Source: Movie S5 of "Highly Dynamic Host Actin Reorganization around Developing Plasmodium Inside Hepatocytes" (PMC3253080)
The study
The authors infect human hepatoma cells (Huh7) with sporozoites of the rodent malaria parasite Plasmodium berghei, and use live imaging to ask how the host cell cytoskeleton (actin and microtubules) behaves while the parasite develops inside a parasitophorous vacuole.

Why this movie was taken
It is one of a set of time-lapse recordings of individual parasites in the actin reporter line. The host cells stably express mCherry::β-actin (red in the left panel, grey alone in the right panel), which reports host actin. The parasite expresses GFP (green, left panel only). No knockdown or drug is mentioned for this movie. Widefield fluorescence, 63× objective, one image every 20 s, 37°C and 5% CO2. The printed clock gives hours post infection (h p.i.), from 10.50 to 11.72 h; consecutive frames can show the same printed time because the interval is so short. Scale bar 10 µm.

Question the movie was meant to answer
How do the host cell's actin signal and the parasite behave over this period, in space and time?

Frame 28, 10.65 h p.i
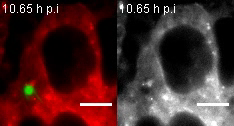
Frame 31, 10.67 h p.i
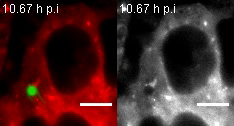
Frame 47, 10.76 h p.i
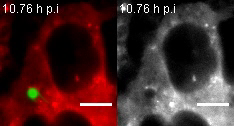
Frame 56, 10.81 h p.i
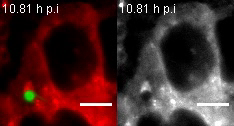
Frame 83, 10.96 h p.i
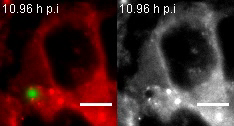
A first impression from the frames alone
Two successive actin bursts at one vacuole sector, each growing outward and then collapsing within minutes. Seen: a spot becomes a patch and then a branched streak about 3 µm long (10.62-10.68 h), which is almost gone at 10.71 h. Margin spots at about the same sector then build a cap and cone (10.77-10.85 h), which break up by about 10.94 h. Most of the rest of the margin stays bare. Established: nucleators such as Arp2/3 activators can drive pulses of assembly on endosomes and pathogen vacuoles. Inference: the vacuole membrane may hold a local, excitable nucleation patch with a refractory time of several minutes. This differs from a uniform coat or an attack on the whole surface.

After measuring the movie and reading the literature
Host actin flares repeatedly beside a malaria vacuole
Around one malaria parasite inside a liver cell, host actin flared twice within about 20 minutes on overlapping but shifted parts of the upper edge of the parasite's compartment, with other actin patches below before and after, which fits the wandering actin clouds the paper already reports and does not show a fixed site.

What cannot be tested here comes first. This is one parasite with two upper-margin actin events and one gap, seen in one plane without a membrane or nucleator marker. A refractory time, sector memory and assembly on the vacuole membrane all need data that do not exist in this movie.

What is seen: the parasite lies in a vacuole that appears as a dark hole in the host actin image. A spot at frames 18-22 becomes a patch, then a streak about 3 µm beyond the hole, fading by frames 38-40. A cap at frames 46-50 then grows into a cone about twice as strong, breaking up from about frame 75. None of 87 cytoplasm control rings rises as much (0.91 at most, against 1.19), and image sharpness is steady through both. These are real events and focus alone does not explain them.

Is it one site? Partly overlapping, but shifted. The second event starts at 66-83°, near the first at about 58°, and the 40-80° sector brightens equally in both. Its main mass then lies at 96-110°, a region that the first event left nearly unchanged. A patch near 250° was lost as the first event began, and after frame 77 actin shifted to the lower margin and stayed there for most of the remaining movie. Signal in the gap fell to about a third, not to nothing. A fixed excitable patch is not supported, though a weaker local bias is not excluded.

Three of three other distinct P. berghei actin movies show actin clouds, and none shows paired bursts at one place. The authors chose those movies.

The source paper describes clouds that move around the vacuole, cycles of polymerisation and depolymerisation, and tail-like forms, and prints part of the second event as Fig 3B. It already suggests the vacuole membrane as origin. The first burst and the angular order were not found there. Repeated actin flashes on pathogen compartments are known from cryptococcal phagosomes, and local WASH-Arp2/3 patches from the Coxiella vacuole.

The parasite moves 4.2 µm downward relative to the cell while upper actin mostly dominates, then returns as actin shifts below. This resembles tail-driven pushing. Against it, motion leads actin asymmetry by about three minutes and the correlation vanishes when actin leads, so pushing is not shown.

Conclusion: a real event, mostly already reported, with an unsupported added interpretation.

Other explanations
1. Fixed excitable patch with a refractory time (first reader): about 10%. For: both bursts are in the upper half, the 40-80° sector brightens equally in both, and a spot persists at about 120°. Against: main peaks 40-50° apart, residual signal in the gap, activity elsewhere before and after. The needed tests, sector statistics over many parasites and repeated intervals, cannot be run: there is one gap in one cell.
2. Constant shell entering and leaving focus: about 5%. For: one widefield plane, parasite moves about 4 µm in the cell frame. Against: steady focus metric, and a change from spot to patch to streak while the hole stays visible. Volume imaging is missing.
3. Docked actin-coated vesicles: about 15% as a contributor. For: discrete spots precede burst 1, small rings lie nearby at frames 66-71. Against: a cone of about 8 µm² joined to the margin. No vesicle marker.
4. Tail pushing the vacuole, a refinement that can coexist with the best explanation: about 30%. For: parasite moves down 4.2 µm (cell-frame y 82.0 to 95.4 px, frames 16-73) while upper actin dominates for most of that time, then returns as actin shifts below; drift-corrected velocity and asymmetry are opposed (r -0.44 to -0.47 at zero lag). Against: the correlation is strongest with velocity leading by about 10 frames (r about -0.6) and vanishes when actin leads; without drift correction it is -0.24, p 0.07; the return starts before upper actin fades.

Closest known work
Nearest: PMC3253080 (opened), the same movie with burst 2 in Fig 3B. Left as new: only the description of burst 1 and the angle-time order in this one parasite. PMC2920849 (opened, passages): cryptococcal phagosomes in macrophages show repeated actin flashes, WASP-Arp2/3 dependent, median three per 18 h; same repeated transient actin on a pathogen compartment, but whole cages, another host cell and pathogen. It cites Yam & Theriot 2004 (Listeria phagosomes in epithelial cells) and Liebl & Griffiths 2009 (bead phagosomes); neither was opened. PMC5927470 (opened, passages): local F-actin patches on the Coxiella vacuole need retromer-WASH-Arp2/3; same locality, no burst-and-gap result in the passages read. PMC5056443 (abstract only): actin cycling on mitochondria.

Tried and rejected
One fixed sector: not supported by the angle-time map, though burst 2 starts in burst 1's sector. Focus or stage drift: rejected as sole cause. GFP peak as focus measure: set aside, flat near 210 over frames 7-77 and probably display-clipped. Pushing by actin: left open because velocity leads asymmetry. Patch area at frames 75-79: inflated by bright cytoplasm, not used. Lower-sector intensities are partly static background from the brighter lower cytoplasm, so lower activity rests on visible patches. Tracking in S6 after frame 336 has no GFP to follow and was ignored.

